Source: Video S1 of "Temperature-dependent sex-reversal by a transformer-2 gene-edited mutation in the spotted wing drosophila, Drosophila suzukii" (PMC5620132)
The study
The authors use CRISPR/Cas9 homology-directed repair in the spotted wing drosophila, Drosophila suzukii, to introduce a point mutation (Pro191Ser, called Ds-tra-2ts2) into the sex-determination gene transformer-2, copying a known temperature-sensitive allele of D. melanogaster. They rear homozygous XX and XY flies at different temperatures and examine body form, gonads, fertility and gene expression.

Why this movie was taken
It is part of the examination of the germ line of chromosomal males. It shows sperm from XY; Ds-tra-2ts2 males at 3 days after adult eclosion; the text cites it when describing males reared at 26 °C. A companion movie shows wild type XY males. Single panel, transmitted light, probably phase contrast (the method is not stated); no fluorescent marker is described for this view. It is a time-lapse of a 21 s period compressed into one second, 8 frames, so about 3 s apart if evenly spaced. No clock is printed. Scale bar 50 µm.

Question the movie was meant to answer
What do the sperm of these mutant males look like, and how do they behave over time?

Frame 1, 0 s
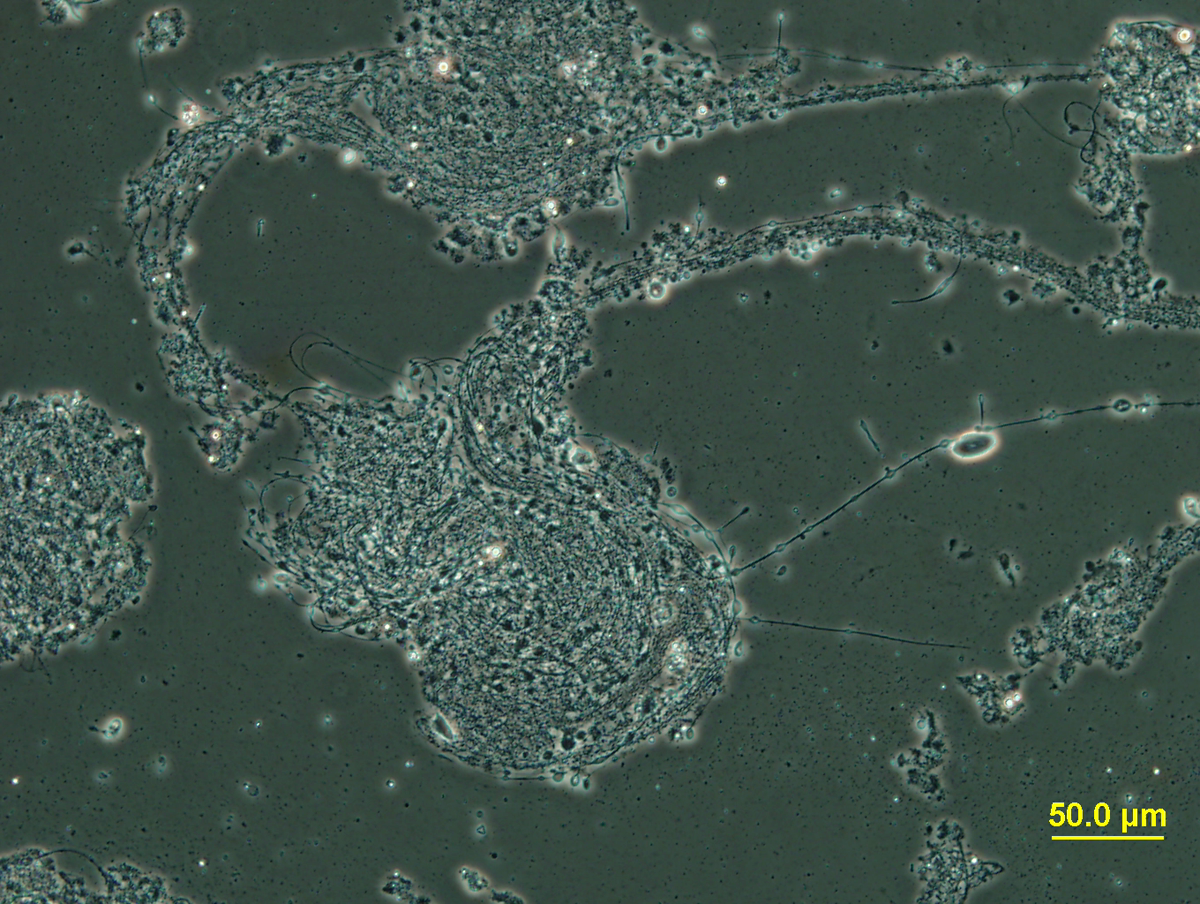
The system is the male germ line of *D. suzukii*, apparently spread from an opened reproductive tract. In *Drosophila*, each germ cell cyst normally forms 64 interconnected spermatids that elongate together, each building a very long tail around an axoneme and paired mitochondrial derivatives. An individualization complex then strips away excess cytoplasm and wraps each sperm in its own membrane. The bundle coils and its sperm pass to the seminal vesicle, with dynein-driven bending making the tails undulate. Tra-2 is an RNA-binding splicing regulator. In *D. melanogaster* it directs female splicing of *doublesex* but is also needed in the male germ line, where it affects transcripts such as *exuperantia* and its own, and males lacking it make immotile sperm. The movie asks whether the Pro191Ser change similarly impairs XY sperm here.

The germ cells have clearly reached elongation: fine filaments run in parallel along cable-like bundles and wind into dense coils, so meiosis and tail growth have probably occurred. Few tails lie free, and some strands carry bead-like swellings, possibly retained cytoplasm from incomplete individualization, or damage or adhering material from dissection. Granular material among the filaments could be degenerating cells or spilled tissue. A single frame cannot show whether the tails beat.

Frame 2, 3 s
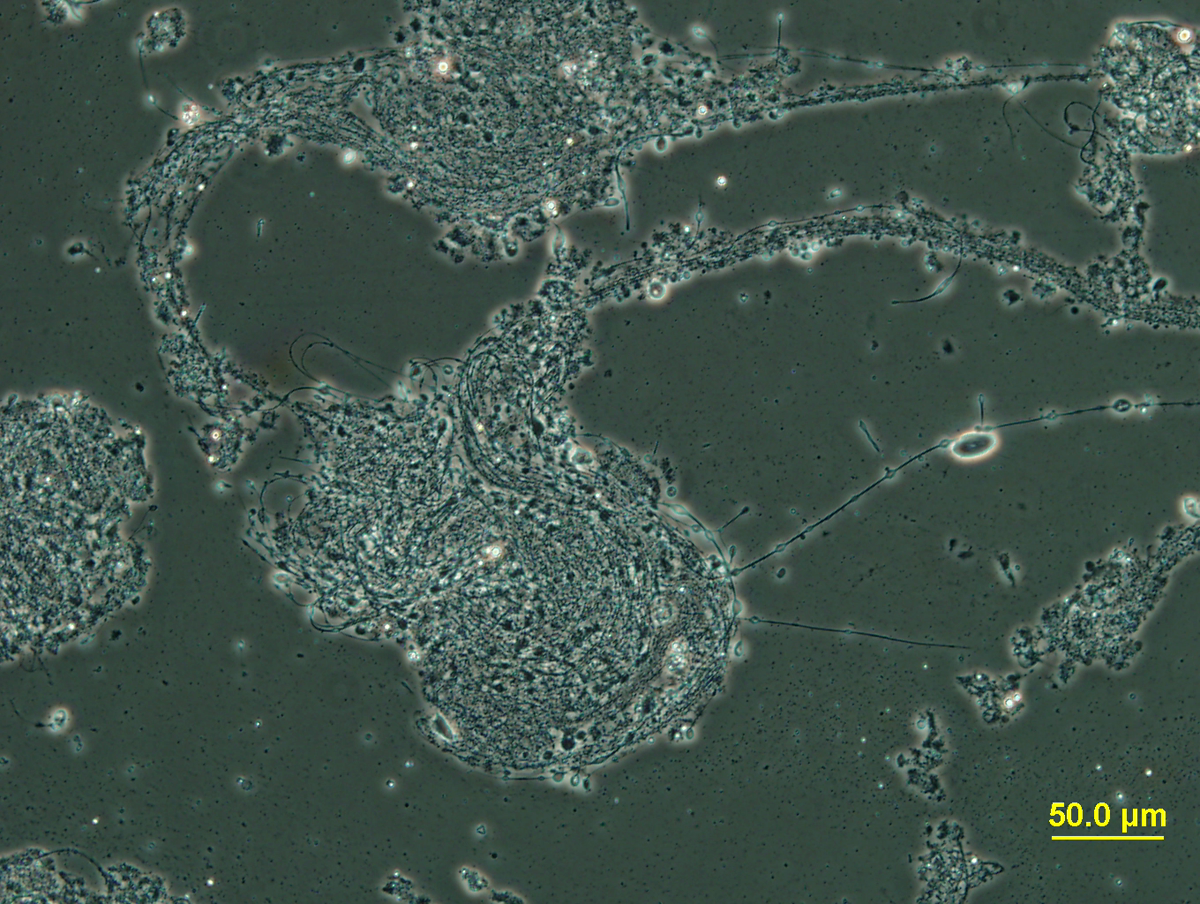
The sperm tails show no active bending over these 3 s. The free tails at the margins of the coils, including the looped filaments between the bundles and the thin tails reaching out from the large coil, keep the same curves and positions, and the packed filaments inside keep the same arrangement. In *D. melanogaster*, the fastest sperm from the seminal vesicle beat about 12 times a second (PMC10786823), so beating tails would be unlikely to return to identical shapes all at once, even at this sparse sampling. In the companion movie, wild type *D. suzukii* tails do glide into new loops over a single interval of this length.

The medium itself is moving: small loose particles drift, and a rounded body with a short projection shifts about 25 µm, most simply explained by fluid flow rather than swimming. The tails stay put despite this, so they are probably tethered in the bundles or stuck to the glass.

The axonemes may therefore be assembled but not driving bending, perhaps because dynein sliding, energy supply or late maturation has failed. Adhesion or loss of viability after dissection could look the same.

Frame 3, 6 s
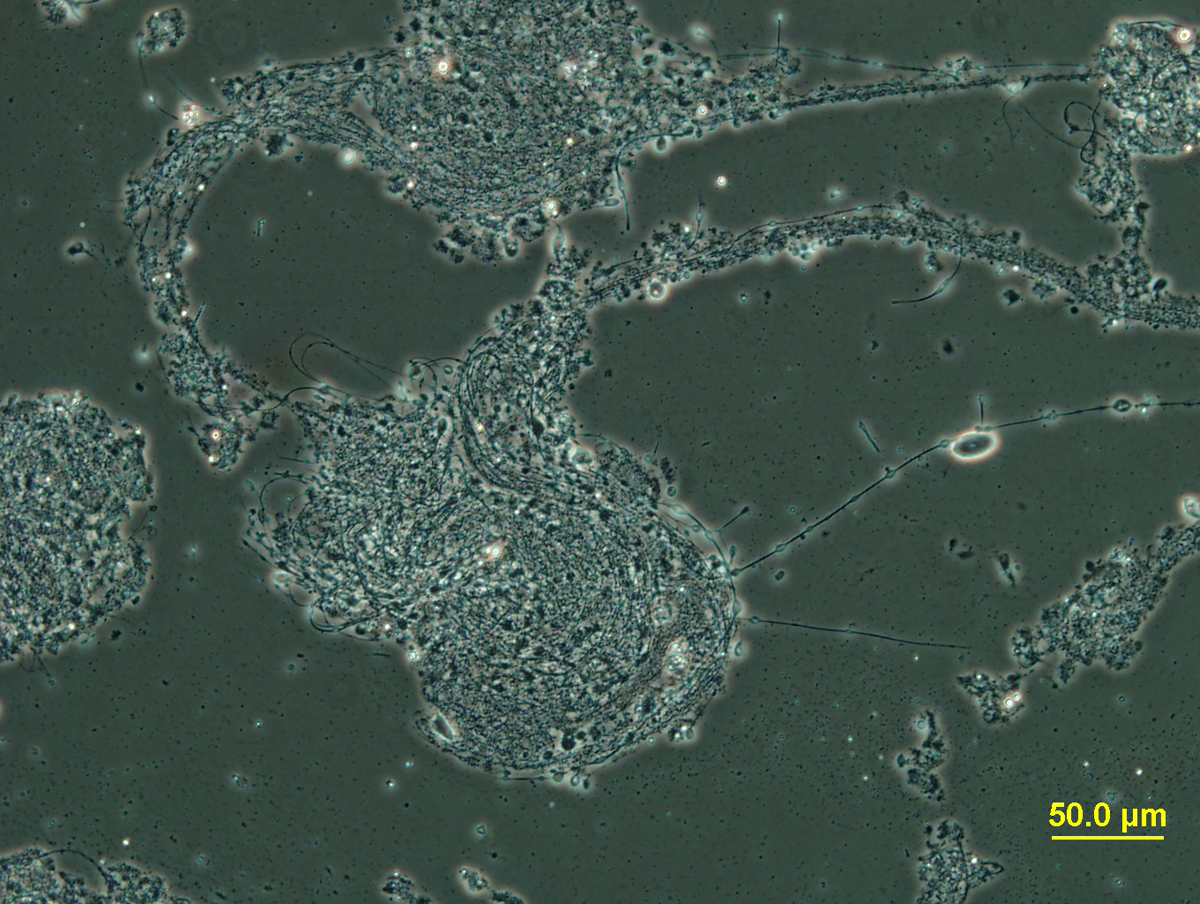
The sperm tails remain motionless for a second interval, which makes a brief pause between beats a less likely explanation. The looped tails beside the coil and the slender tails stretching from its far side hold the same curves, and the densely packed filaments do not shift or uncoil. No wave passes along the bundles.

Flow continues around them: the rounded body with a projection has been carried to the edge of the view or beyond it, and a short rod near the coil has moved about 20 µm and turned. The rod is probably a loose fragment or a bacterium; its displacement alone does not show swimming.

Even the thin, exposed tails show no clear bending, so crowding inside the bundles is unlikely to be the whole explanation. Axoneme sliding may be inactive, or the cells may lack ATP or be dead, but sticking to the glass could also hold exposed tails still. These frames cannot separate those causes or link them directly to Tra-2.

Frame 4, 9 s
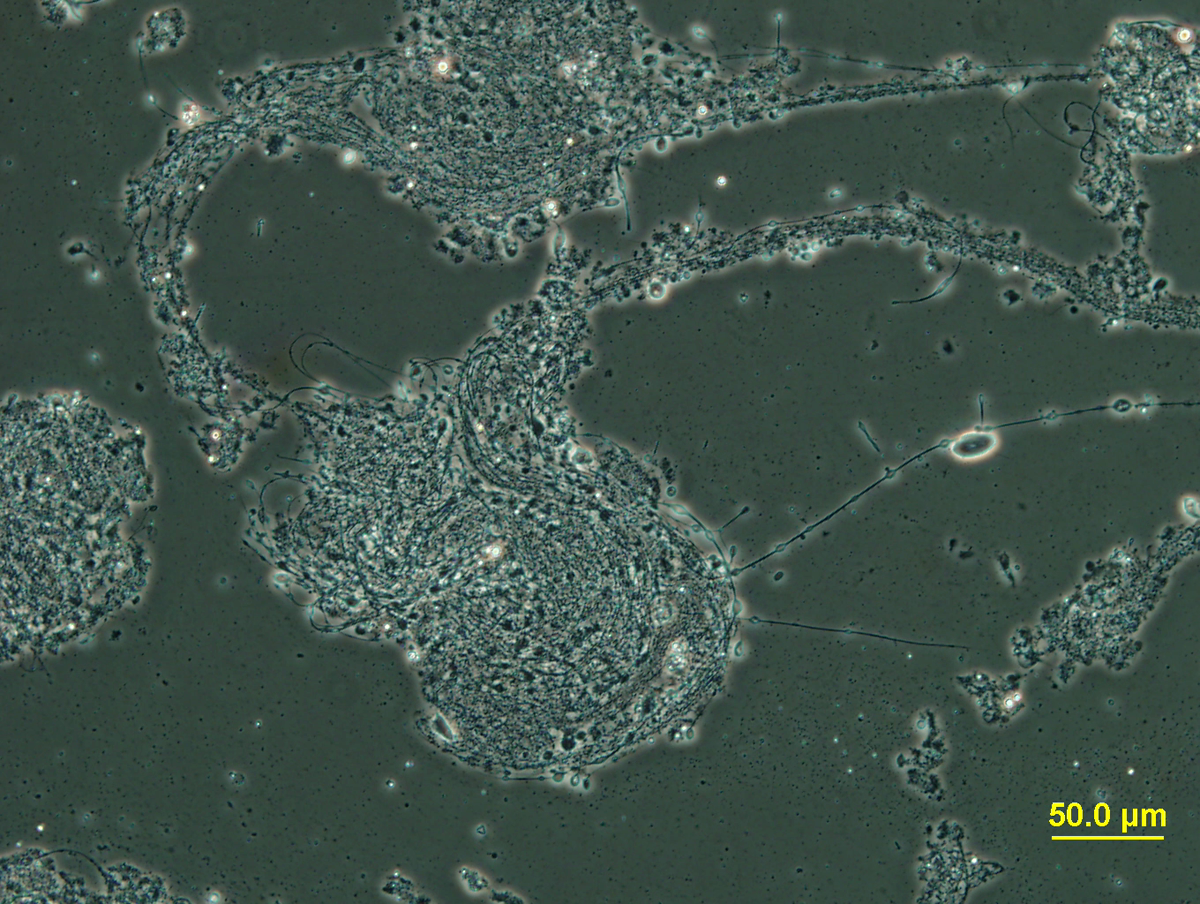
The sperm tails remain motionless through a third interval. The hairpin-shaped tails above the coil, the curved ones along its flank and the two long tails on its far side keep their bends. Meanwhile the surrounding fluid is still moving, since loose particles have shifted and a short rod beside the coil has left its place.

The persistent bends are compatible with more than one state. In other species' sperm, sudden ATP loss can leave dynein locked to the microtubules, freezing a flagellum in a bent "rigor" shape. Here, anchoring at both ends or sticking to the glass could hold the loops just as well, so rigor is only a possibility.

The bead-like swellings on the long tails also stay in place. This says little about individualization: in *D. melanogaster* its actin complexes travel only a few micrometres per minute, so any movement over 9 s would be barely detectable, whereas normal beating would be obvious.

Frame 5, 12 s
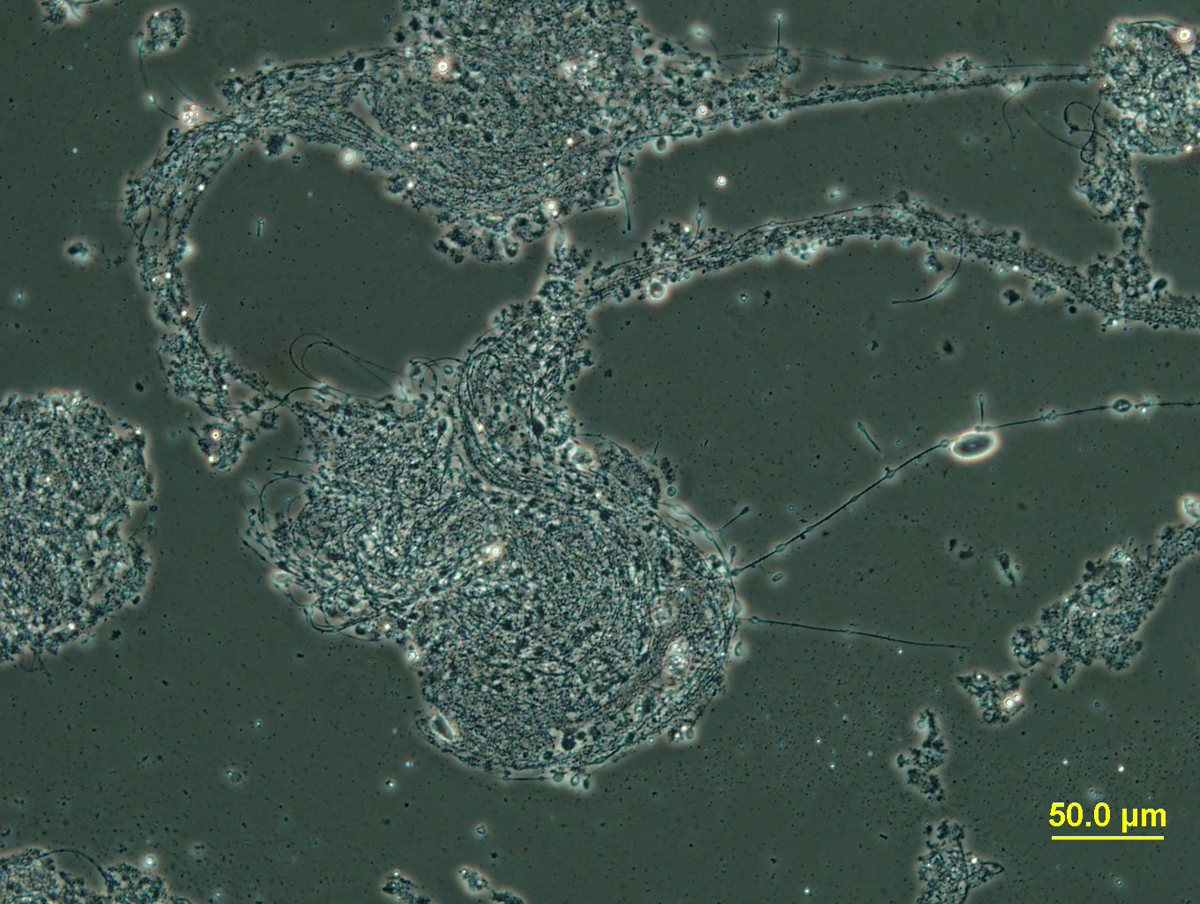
The sperm tails still generate no visible bending, extending the stillness to about 12 s. The two hairpin tails beside the coil and the hooked tails along its flank keep their curves, and the packed filaments neither slide nor unwind. A few loose particles have moved, so the fluid around the sperm is still mobile.

The slender tail reaching out from the far side of the large coil is informative because its outer end appears free. Anchoring at both ends therefore probably does not explain its stillness, although adhesion along its length could. An inactive axoneme can itself be stiff enough to resist gentle drift, so the lack of passive swaying does not prove that it is stuck.

In *D. melanogaster*, males have normally stored motile sperm by 3 days after eclosion. Simple youth is thus a less likely explanation here, but failed maturation, an inactive motor or death during preparation all remain possible.

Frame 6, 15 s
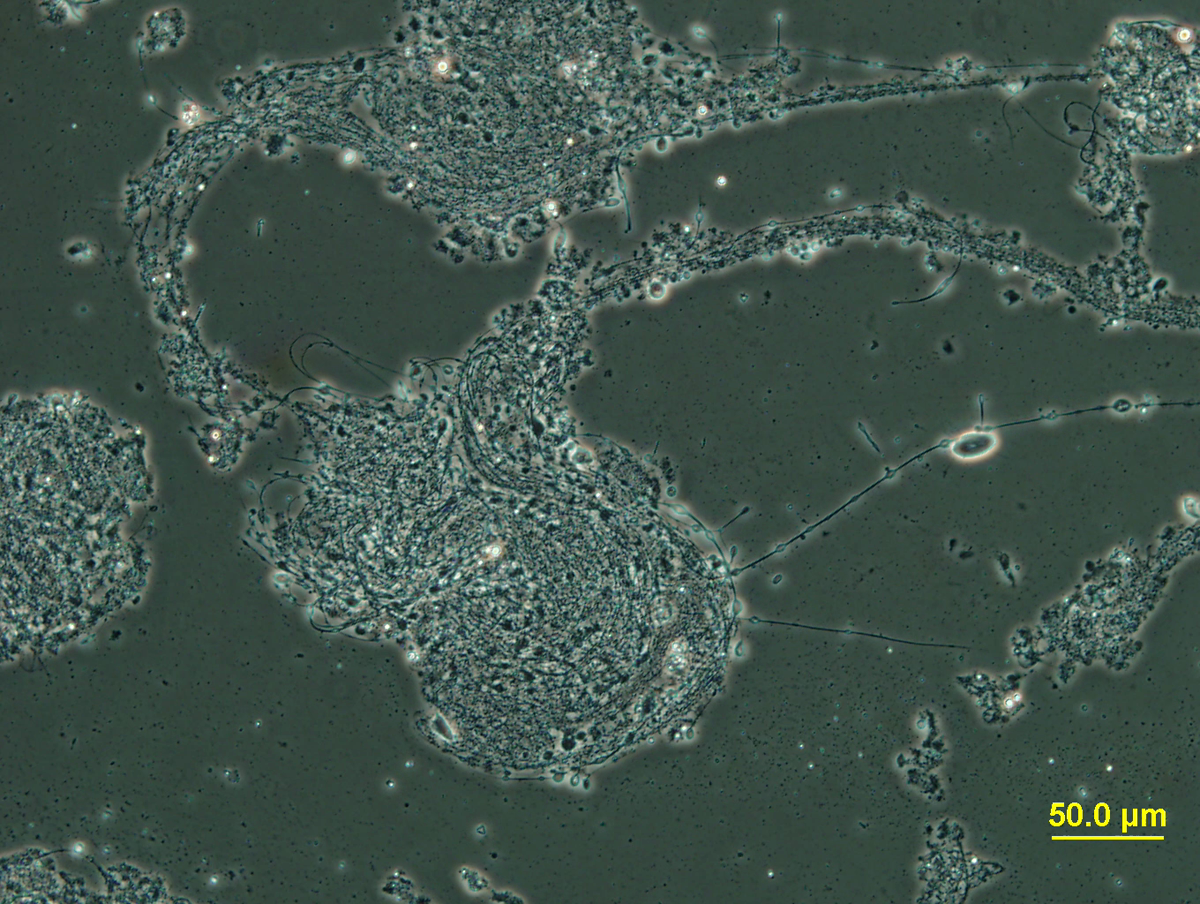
The sperm remain immotile through a fifth interval, about 15 s in all, and the stillness is shared across the preparation. The hooked tails on the flank of the large coil, the fine ends projecting from the neighbouring separate mass and the slender tails on the coil's far side all keep their shapes. Tiny loose particles have been rearranged, and a small refractile body seems to have drifted about 30 µm, so the fluid is still mobile.

Because tails in separate masses are equally still, scattered injury to single sperm is a poor explanation. A shared cause fits better: probably a defect arising during sperm development, or a condition affecting the whole preparation, such as loss of ATP or an unsuitable medium.

The coils do not unwind. The dense masses only creep outward evenly from their own centres, typically by about 0.1 µm since the start, which is probably passive swelling or flattening. Active sperm packed this densely would be expected to send waves through their neighbours, so beating hidden just inside the visible edges also looks unlikely.

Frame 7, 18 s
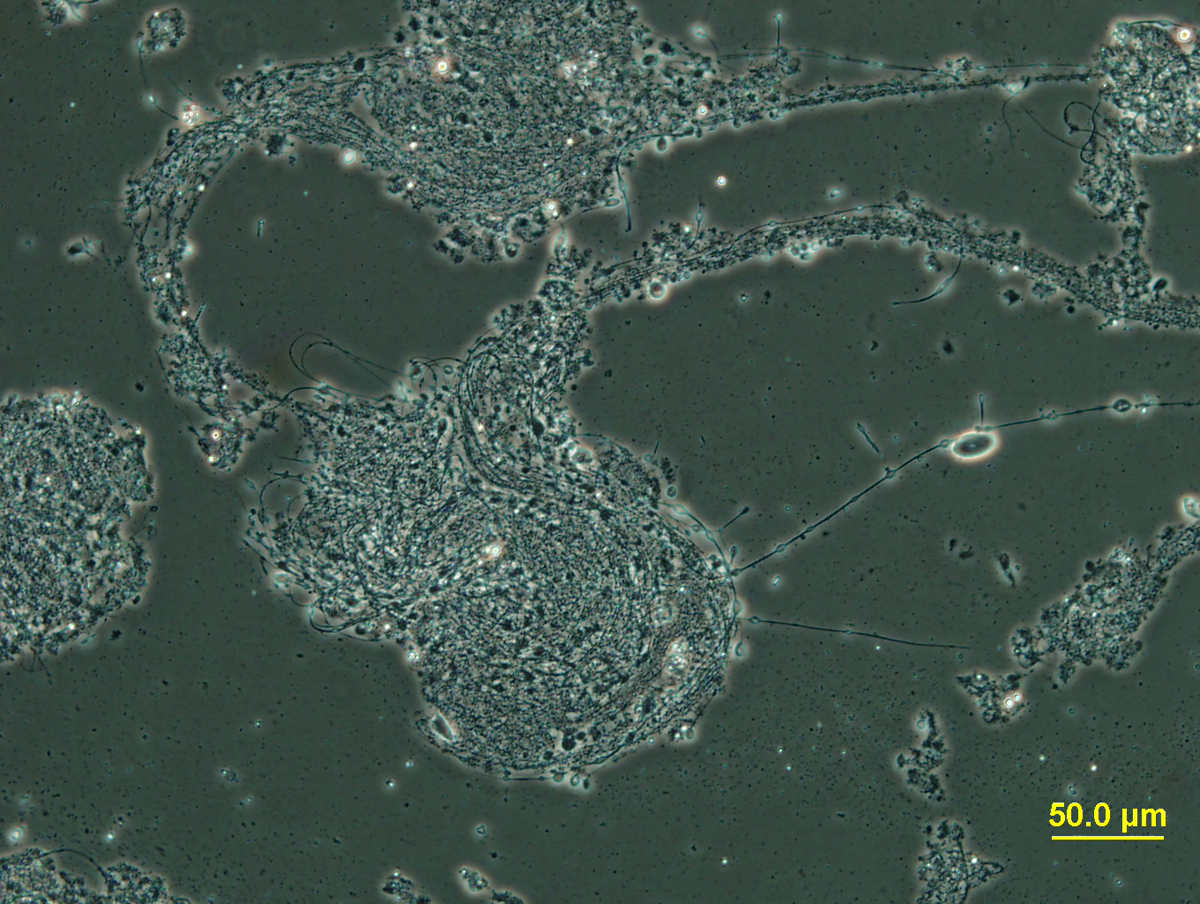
The sperm remain immotile through a sixth interval, about 18 s in all. The hooked tails on the flank of the large coil, the fine ends at the edge of the separate mass and the exposed tails on the far side hold their curves, while small particles between the masses are rearranged and refractile bodies drift about 25–50 µm past the neighbouring clump. Beside the curved bundle, a drifting refractile body overlaps a dark clump that itself stays in place, so the clump's altered outline is not movement of a cell.

*Drosophila* sperm are very long, well over a millimetre in *D. melanogaster*, so each exposed stretch is probably only part of a cell. Still, beating elsewhere along a tail should tug or send waves into at least some of these stretches, and none appear.

If this stillness also holds inside the animal, it would probably cause sterility: in *D. melanogaster*, mutant sperm that beat but cannot swim already fail to enter the female's storage organs (PMC10786823). The movie itself does not test fertility.

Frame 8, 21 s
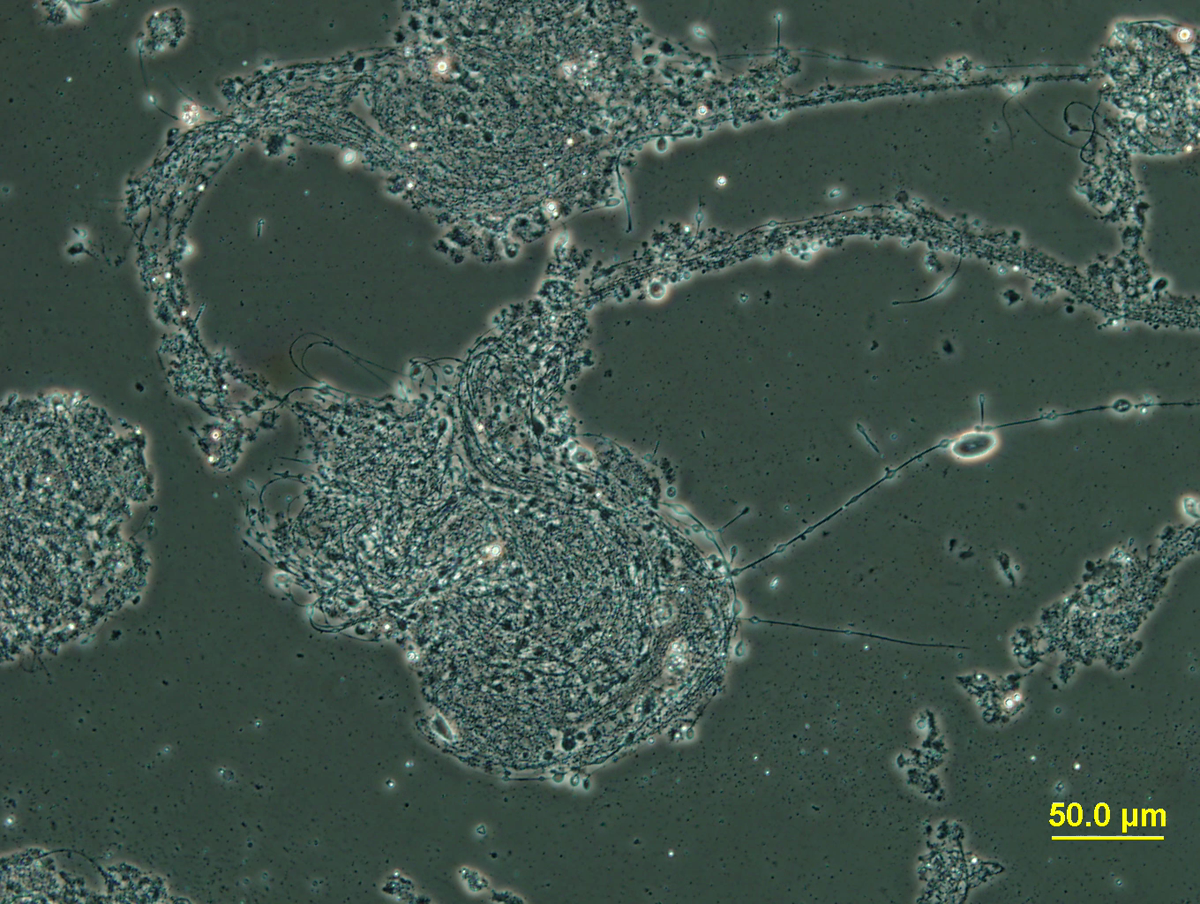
The sperm remain immotile to the end of the record. Over this last interval the hooked tails on the coil's flank, the hairpin tails and the slender tails on the far side keep their curves, while tiny particles in the open fluid are rearranged and the refractile body beside the curved bundle drifts clear of the dark clump. A pale point on the long beaded strand is a drifting particle crossing it, so the strand has probably not broken. Across seven intervals no tail has visibly beaten, although a brief twitch between frames could be missed.

Sperm construction has therefore gone much further than function: these germ cells made long tails that do not propel. Tail length alone does not show an intact motor, because in *D. melanogaster*, spermatid tails can elongate without a normal axoneme, supported by mitochondria and cytoplasmic microtubules. Electron microscopy could check this.

The immotility resembles that of *D. melanogaster* males lacking Tra-2, making a conserved germline role plausible. Wild type sperm of the same adult age swim in the companion movie, with loose tails gliding through changing loops, so neither youth nor the sampling explains this stillness. One preparation of each genotype still cannot exclude damage to this one.

